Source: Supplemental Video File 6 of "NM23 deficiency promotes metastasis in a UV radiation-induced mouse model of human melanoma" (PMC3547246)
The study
The authors cross mice lacking one copy of both nm23-m1 and nm23-m2 with mice overexpressing hepatocyte growth factor (HGF+), induce melanomas with UV radiation, and establish cell lines from back skin tumours: three from HGF+ mice (A-T1, A-T2, A-T3) and three from HGF+ × [m1m2]+/− mice (B-T2, B-T5, B-T6), which have about half the NM23-M1 and NM23-M2 protein.

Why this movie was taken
It is one of six scratch-wound movies, apparently one per line. The file has no descriptive caption; from file order it is probably B-T6 (HGF+ × [m1m2]+/−), but this is not confirmed. Confluent cells were kept 24 h without serum, then scratched with a 200 µl pipette tip and washed. The view is a single panel of unlabelled cells in greyscale transmitted light, with no fluorescent marker. Images were taken every 30 min over 24 h (48 frames). No clock or scale bar is printed.

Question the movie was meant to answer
How do cells of this line move after the scratch, as a sheet or individually, how fast, and how much of the gap do they cover?

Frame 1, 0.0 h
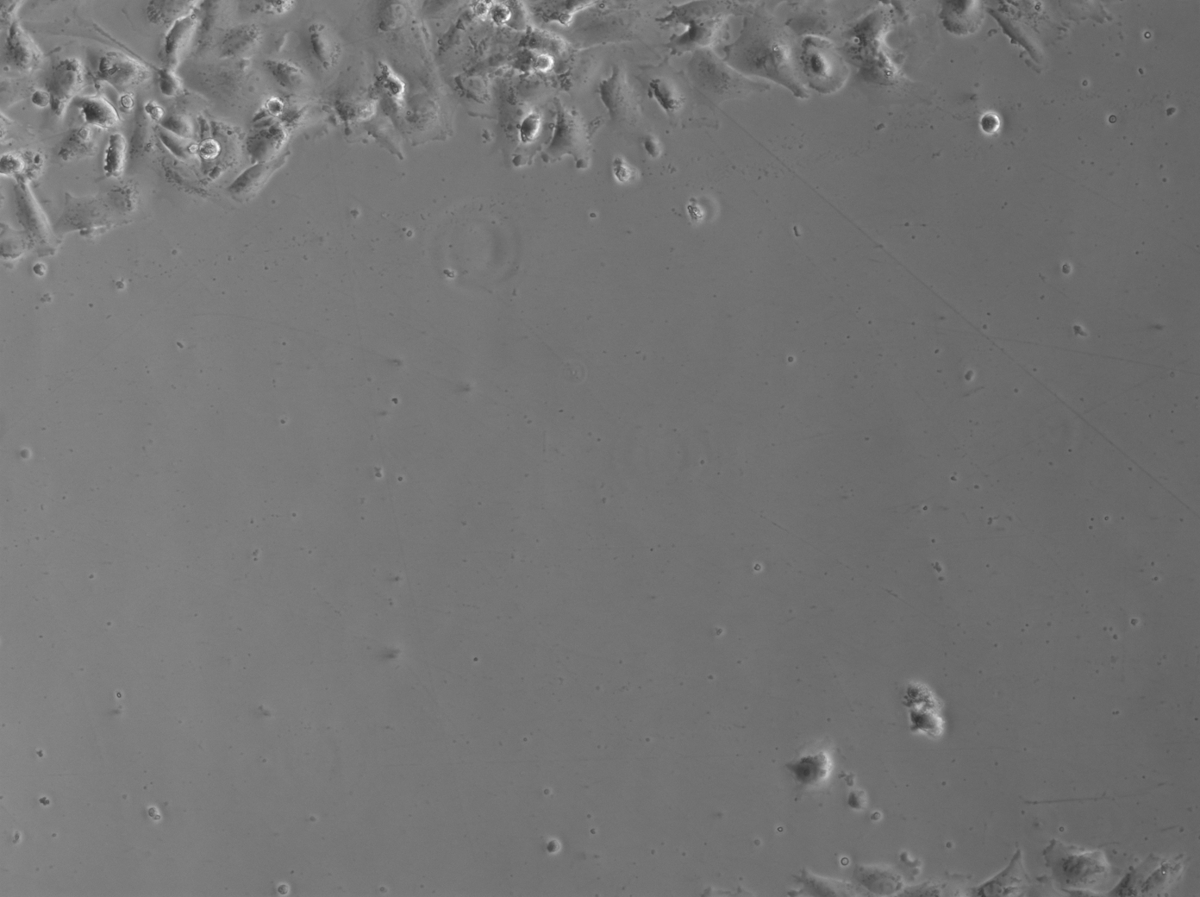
These melanoma cells have just lost their neighbours and face a broad strip of bare substrate, which should release edge cells from contact and let them polarise into it. Such movement generally relies on Rac- and Arp2/3-driven actin pushing a lamellipodium forward, integrin adhesions gripping the substrate, and myosin II retracting the rear. HGF, overexpressed in the mice of origin, activates Met and in other cells promotes scattering and motility; NM23 proteins are nucleoside diphosphate kinases that restrain motility and metastasis in many models. If this is B-T6, both NM23 isoforms are roughly halved, but this movie alone cannot isolate that effect. After 24 h without serum, migration should contribute more to closure than proliferation, though division is not excluded.

At present the gap is almost empty. The main margin is ragged: flattened polygonal and spindle-shaped cells overlap loosely, with bays between them and no continuous front, suggesting weak cohesion, although the tip could also have torn the edge. A few cells already have thin, spread borders, but one frame cannot show whether these are advancing. Refractile round cells on the layer could be mitotic, dying or loosened by scratching. Two compact bodies stand isolated near the sparse opposite margin, probably cells or clumps left by the scratch.

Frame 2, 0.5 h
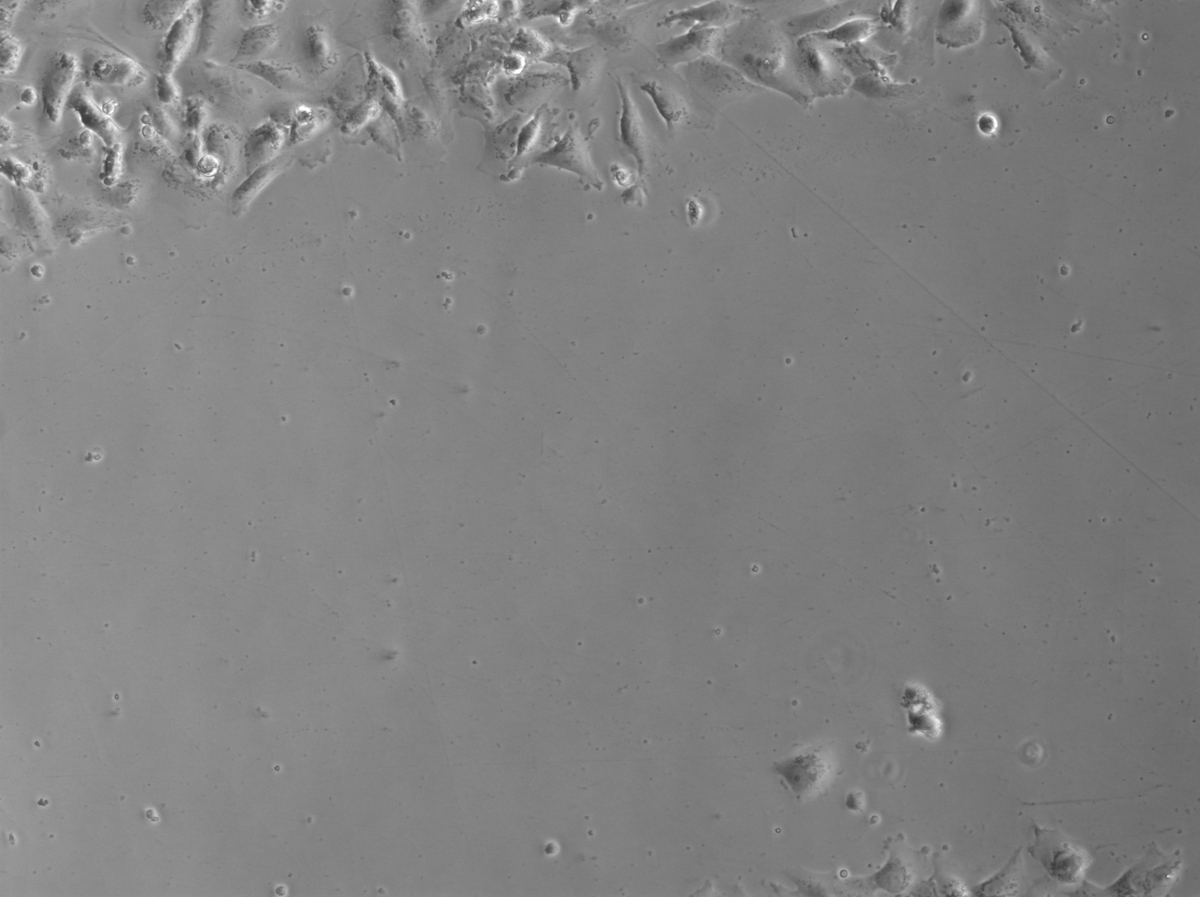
The melanoma cells are polarising within the first half hour of imaging, and they do so one by one. In the central part of the main margin, a compact cell has stretched into a long spindle pointing into the gap, and a neighbour has flattened into a triangle with a thin pointed extension. Farther along, thin lamellae now project from under the thicker cell bodies. Neighbours change by different amounts and the bays between them remain, so this looks like independent protrusion rather than a sheet advancing. Net gain into the gap is slight.

This speed fits reorganisation of existing actin and adhesions, probably Rac-driven. The delay between scratch and first image is unknown, however, so an earlier start, and some contribution from new gene expression, cannot be excluded. Recovery from the tip's mechanical damage could add to it.

Near the opposite margin, one of the two isolated bodies has flattened into a polygonal cell, showing it is alive and re-adhering. The other stays compact, so its viability remains unclear. Cells of that margin are also spreading and extending points.

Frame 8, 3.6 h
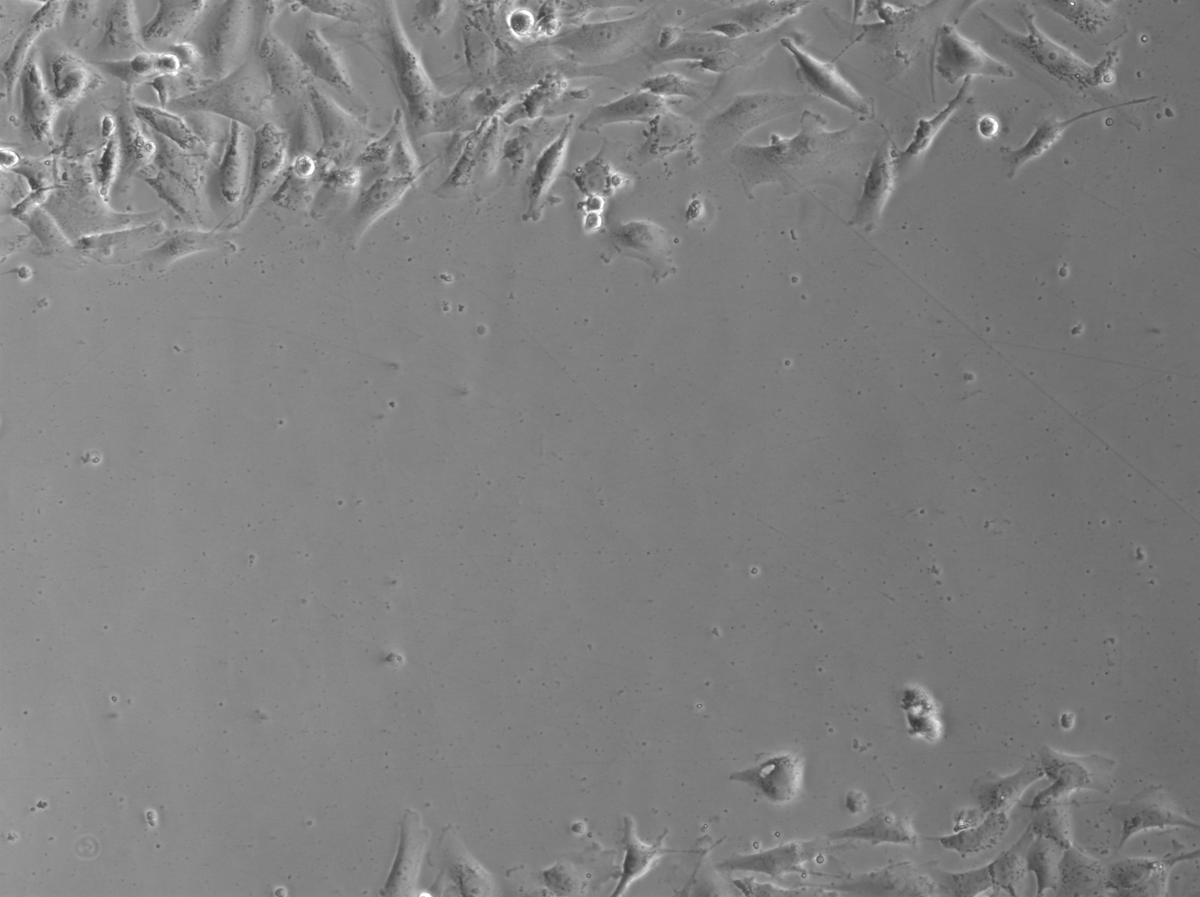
The melanoma cells have moved from polarising to crawling, individually and unevenly, and some are already dividing. At one end of the main margin, spindle-shaped cells have separated from the layer and spread into the gap; the farthest still has a long, thin process. At the other end, cells mostly flatten and fill the bays, so the front there gains little.

Protrusion does not guarantee persistent travel. One edge spindle first lengthened into the gap, then shortened after about 2.6 h as its rear apparently released, and now lies along the margin. This fits a cycle of protrusion, adhesion and myosin-driven retraction, with contact possibly steering the cell sideways.

In the centre of the main margin, another edge spindle rounded into a smooth sphere by 3.1 h, leaving a thin fibre on the substrate, and is now an apparent daughter pair. Cells deprived of serum for 24 h are thus still entering mitosis. Other cells in the layer also rounded, fate mostly unresolved.

The opposite margin has advanced with loosely connected cells. Its isolated polygonal cell has sharpened a point but barely moved, while the compact body beside it remains unchanged, making it more likely dead or debris. Most of the gap remains open.

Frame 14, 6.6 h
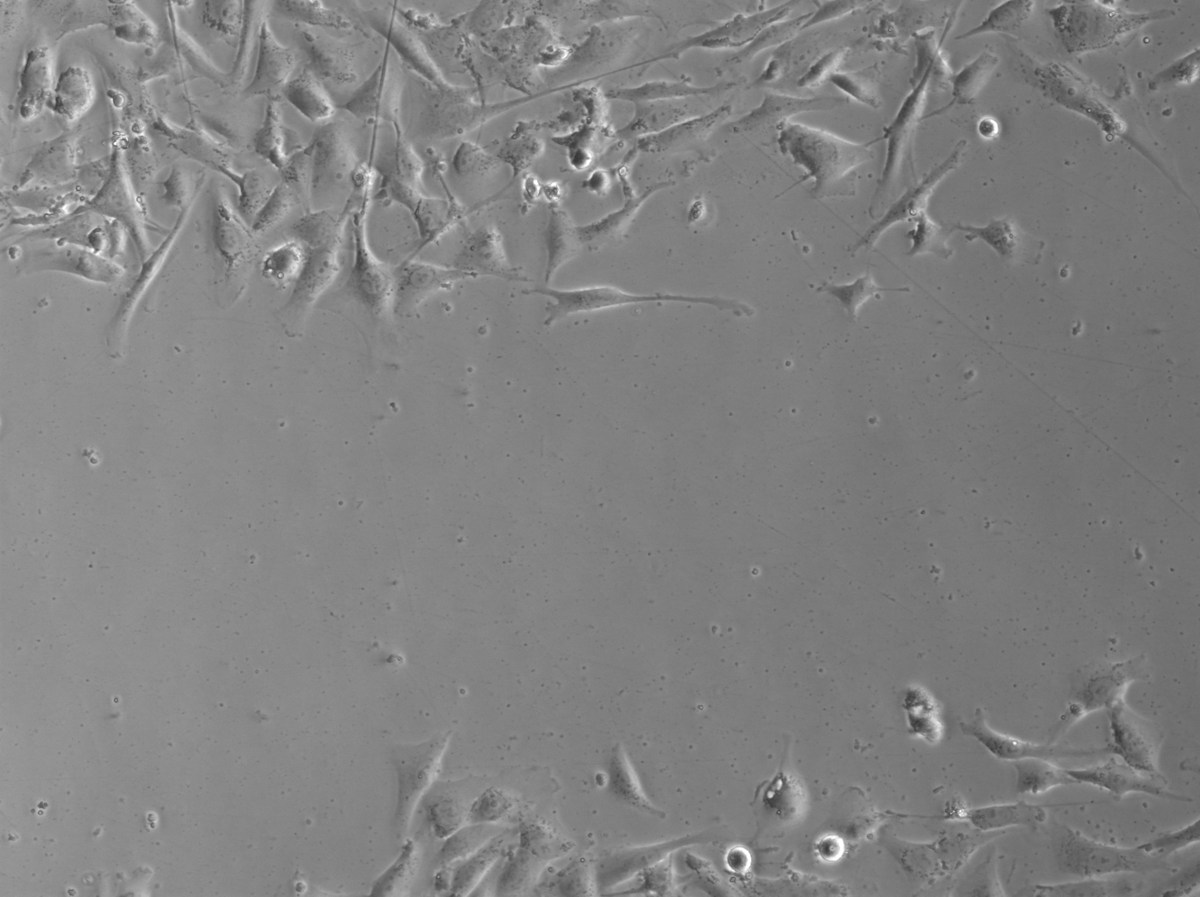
Division is now adding cells to the crawling front. Near the sparse end of the main margin, an edge spindle rounded up by 5.1 h, appeared as a pair at 5.6 h, and its daughters respread and separated, one moving farther into the gap. A cell at the opposite margin did the same from 4.1 h, and one daughter now leads locally as a spindle. At least two more pairs formed behind the main margin, so I should give proliferation more weight than I first did. Cycling after serum starvation could reflect HGF-Met signalling or the transformed state, but this is untested.

Both margins advanced, still without a continuous sheet. A central cell pushed out a broad lamella while a long, taut tail stayed anchored in the layer, suggesting slow rear release. Another left the edge but stretched along it, gaining little further depth. The isolated cell withdrew its point and repolarised almost in place. Most of the gap remains open.

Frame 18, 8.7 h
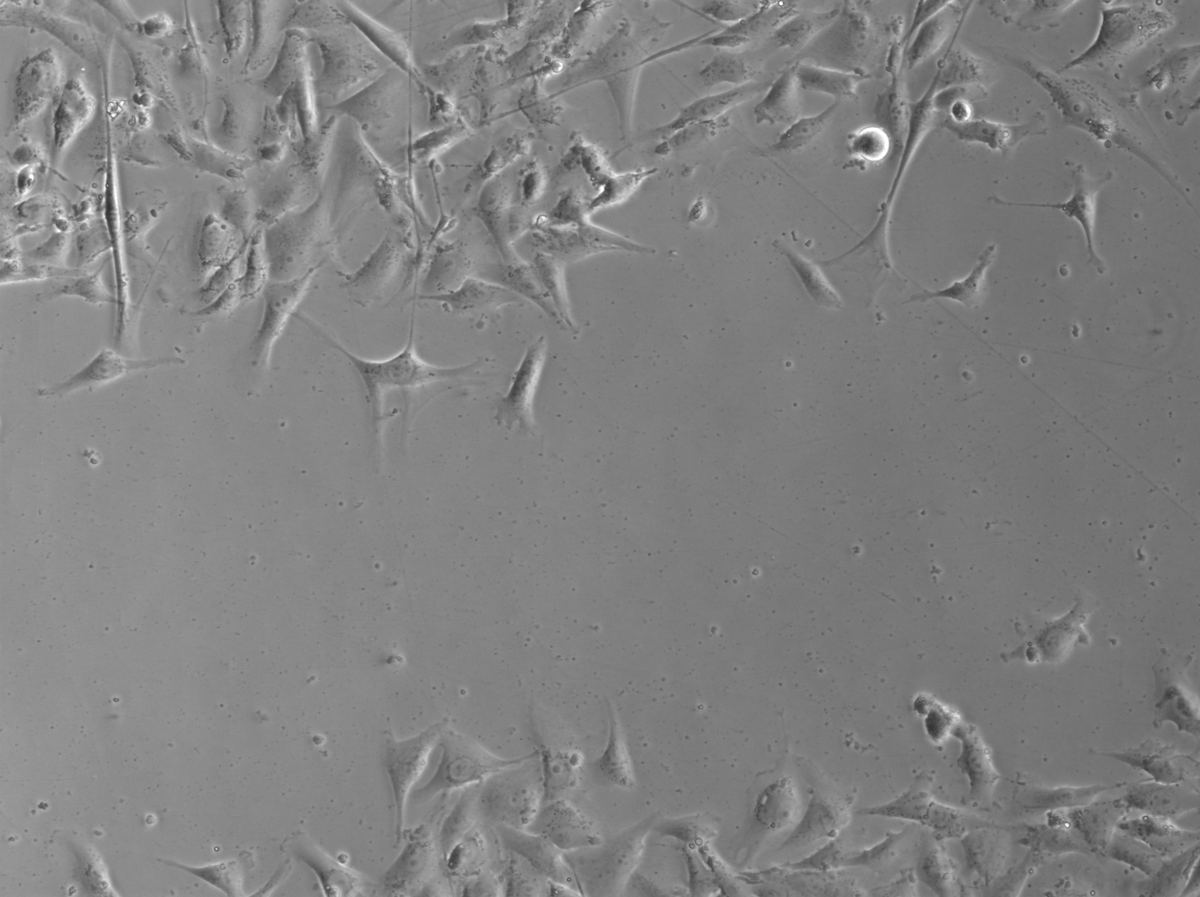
The melanoma cells are escaping the margin singly, and those that leave can re-aim. The cell previously stretched along the edge kept its long lateral process until about 7.1 h, withdrew it, turned into the gap and is now a detached spindle farther in. This suggests its protrusive pole shifted, probably through altered Rac activity and adhesion turnover, though contact with neighbours could also have steered it. The central tailed cell advances more steadily, extending several thin protrusions while its tail stays anchored, so rear release still lags. At the sparse end, cells mainly lengthen, shorten or drift sideways, gaining little net depth.

Division continues at both margins: two round cells at the opposite edge became pairs by 7.1 h and flattened by 7.7 h. Another cell there has detached and moved ahead alone. A migrating cell now touches the compact body, which has shifted and changed shape, perhaps pulled passively; its viability remains unresolved. Both fronts gained ground, but much of the gap is still open.

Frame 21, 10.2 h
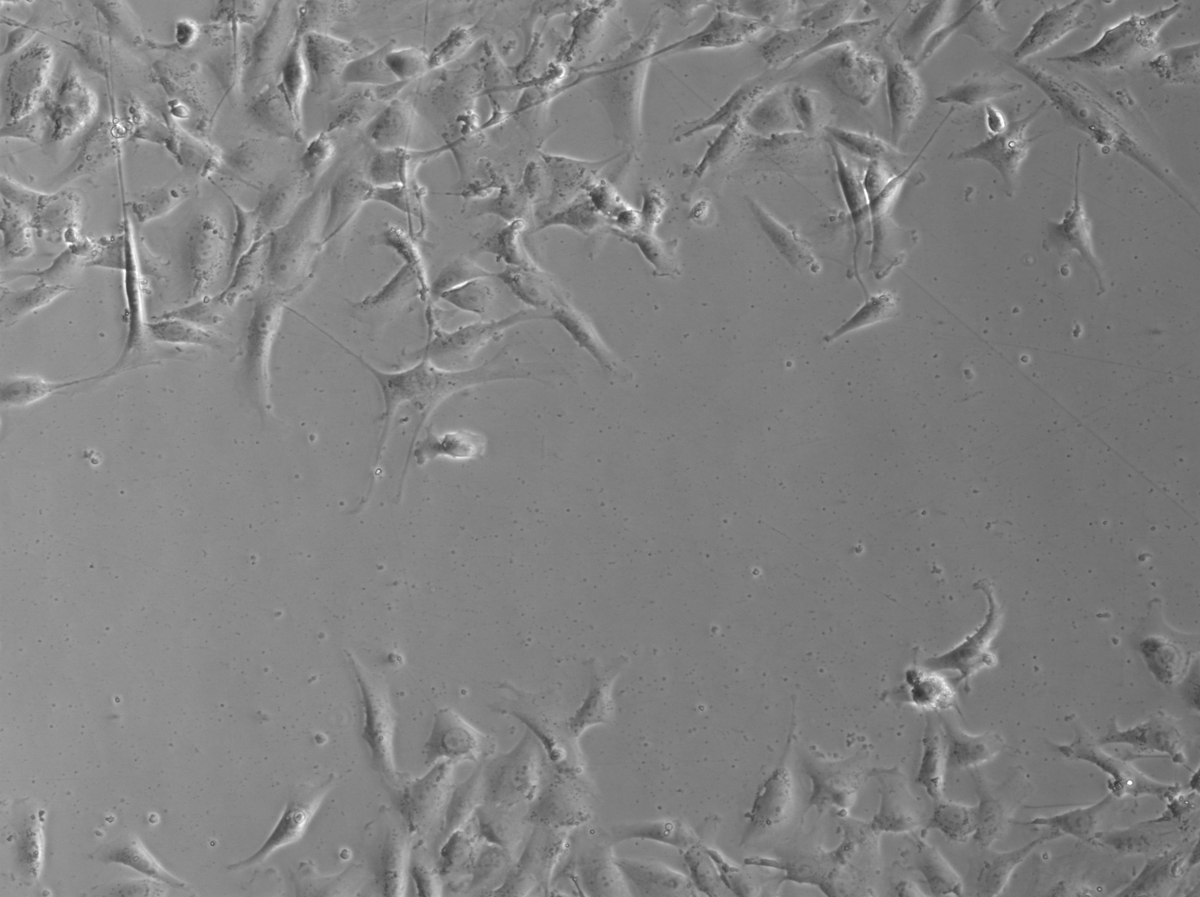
The melanoma cells stay highly motile, but much of their movement is now sideways or even backward, so gap closure lags behind activity. The detached spindle beside the central tailed cell became three-pointed by 9.2 h, stretched along the margin by 9.7 h, then shortened abruptly against its neighbour's process. Rear release or contact-triggered collapse is probable; rounding for mitosis is possible. The tailed cell itself has nearly stalled since 8.7 h: its two forward processes lengthened but its body barely advanced. Its several anchored processes probably pull against one another.

Near the sparse end, the bright round cell became two lobes by 9.2 h and is now apparently two slender daughters, consistent with division. Nearer the centre of the main margin, another apparent pair formed at 9.2–9.7 h and is respreading.

At the opposite margin, spindles are moving out ahead of the layer. The lone cell that had detached and gone ahead, however, crawled back to the compact body, trailing a curved tail; the isolated polygonal cell stayed in place. With no consistent direction among these loose cells, much of the gap remains open.

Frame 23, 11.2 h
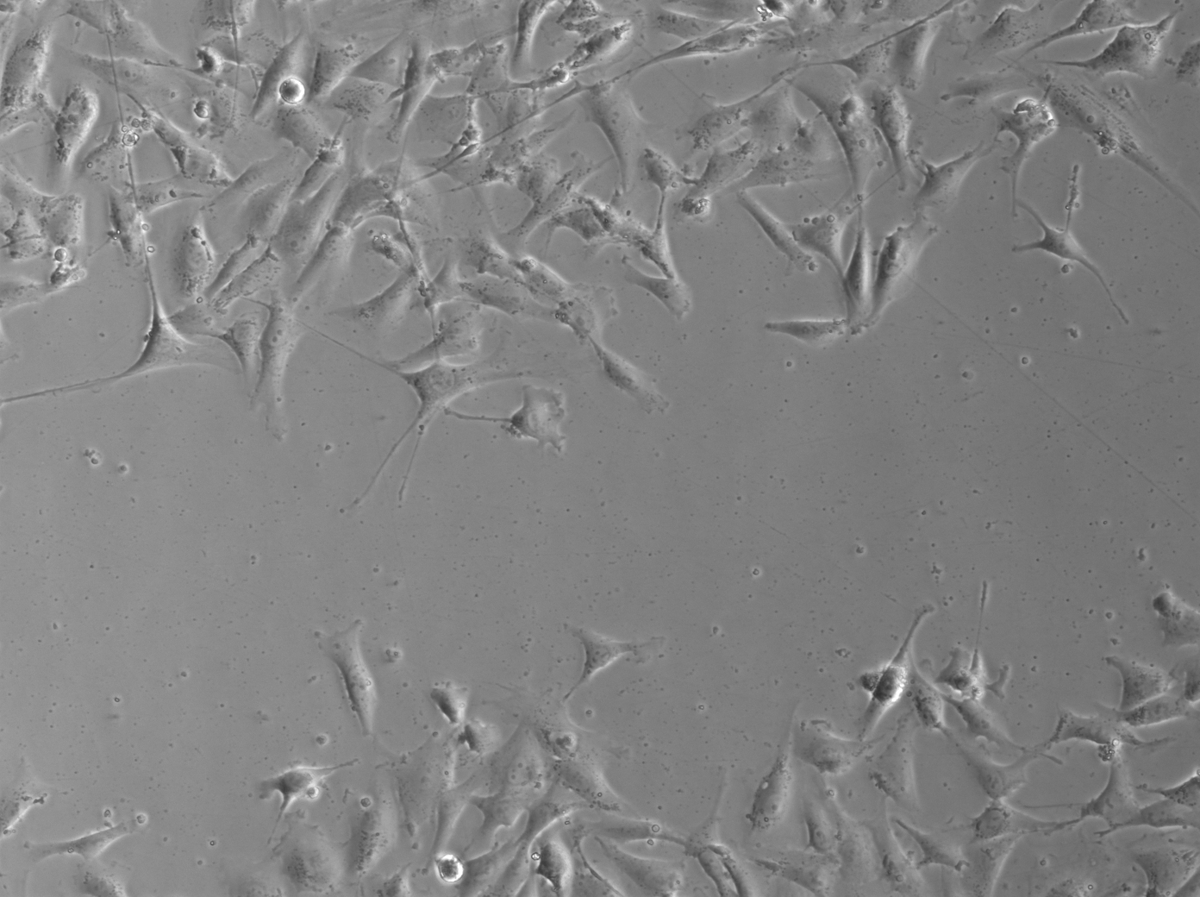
The melanoma cells can collapse, re-aim and set off again within an hour. The cell that shortened against the tailed cell did not divide: it respread into a three-pointed shape by 10.7 h, then crawled away with a broad leading lamella and a thin trailing process. That makes mitotic rounding unlikely and suggests contact inhibition of locomotion, with protrusion probably suppressed at the contact and renewed opposite it. Its route ran along the margin, gaining little depth, while the tailed cell stayed nearly put.

At the opposite margin, a flattened edge cell rounded up by 10.7 h and is now an apparent daughter pair. Two spindles there have moved out ahead, one newly free of the layer and the other still trailing a thin tail. The lone cell that crawled back slid past the compact body and shortened toward the margin, leaving its tail stretched into the gap as a thin, anchored fibre. The compact body now lies within or on an elongated cell, so it either respread alive or is debris being carried; calling it probably dead was premature. Most of the gap remains open.

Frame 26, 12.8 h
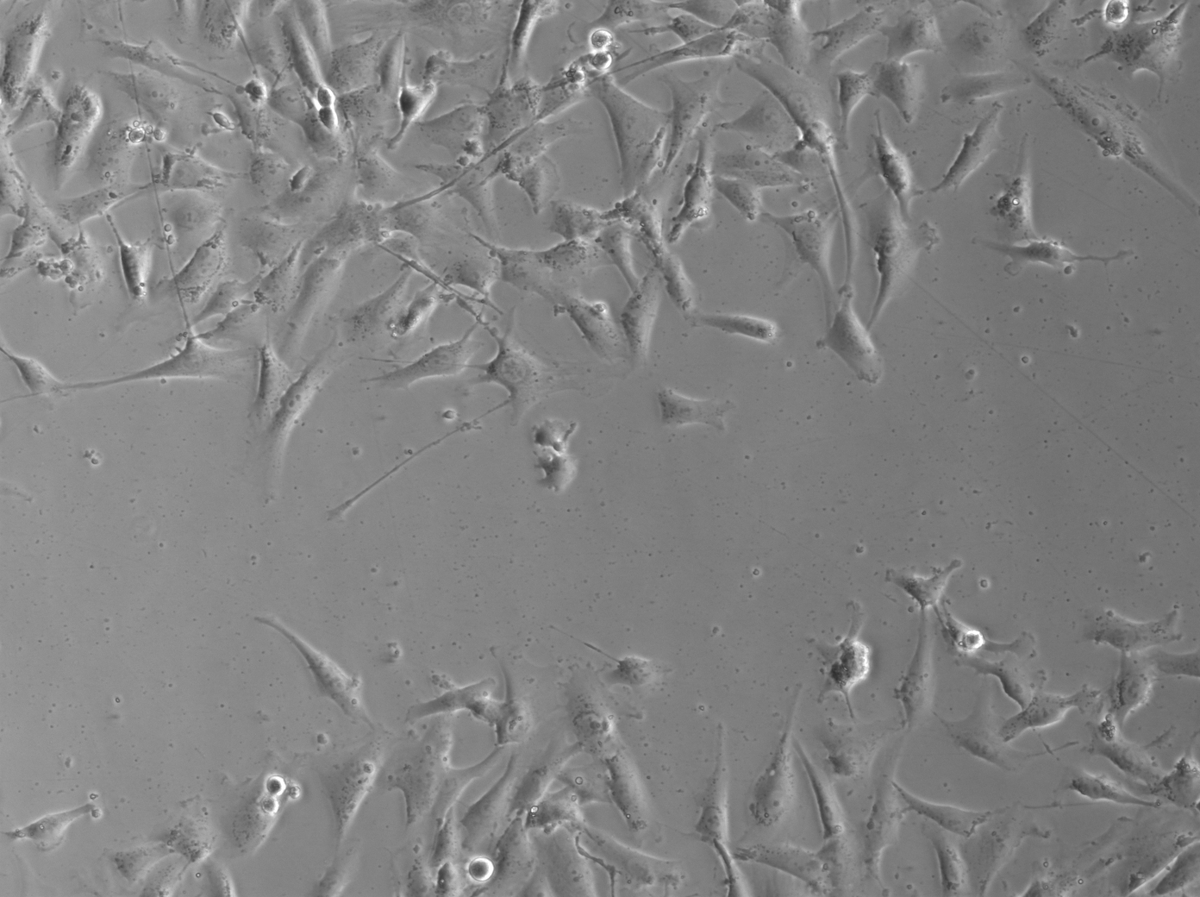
The melanoma cells are now dividing even out in the gap, so mitosis is briefly interrupting their migration. The cell that had crawled away from the tailed cell went deeper by 11.7 h, rounded up by 12.3 h and is now two lobes starting to respread, leaving remnants of its thin process behind. Its earlier shortening still looks like collapse, not mitosis. Within the main layer, two other round cells also became pairs. At the opposite margin, an advancing spindle rounded by 11.7 h and was a pair by 12.3 h, and the lone cell beside the compact body also rounded, then became lobed, its fate unresolved.

The tailed cell has not only stalled: one forward process withdrew, and the body slid sideways along the margin while the other process's tip stayed put. That process is now thin and beaded, more like a trailing fibre than a leading edge, so tension from the remaining attachments probably won. A nearby edge spindle, by contrast, detached and advanced alone.

At the opposite margin, the compact body separated from the elongated cell and now has thin points at both ends, favouring a living, poorly spread cell over debris. Much of the gap remains open.

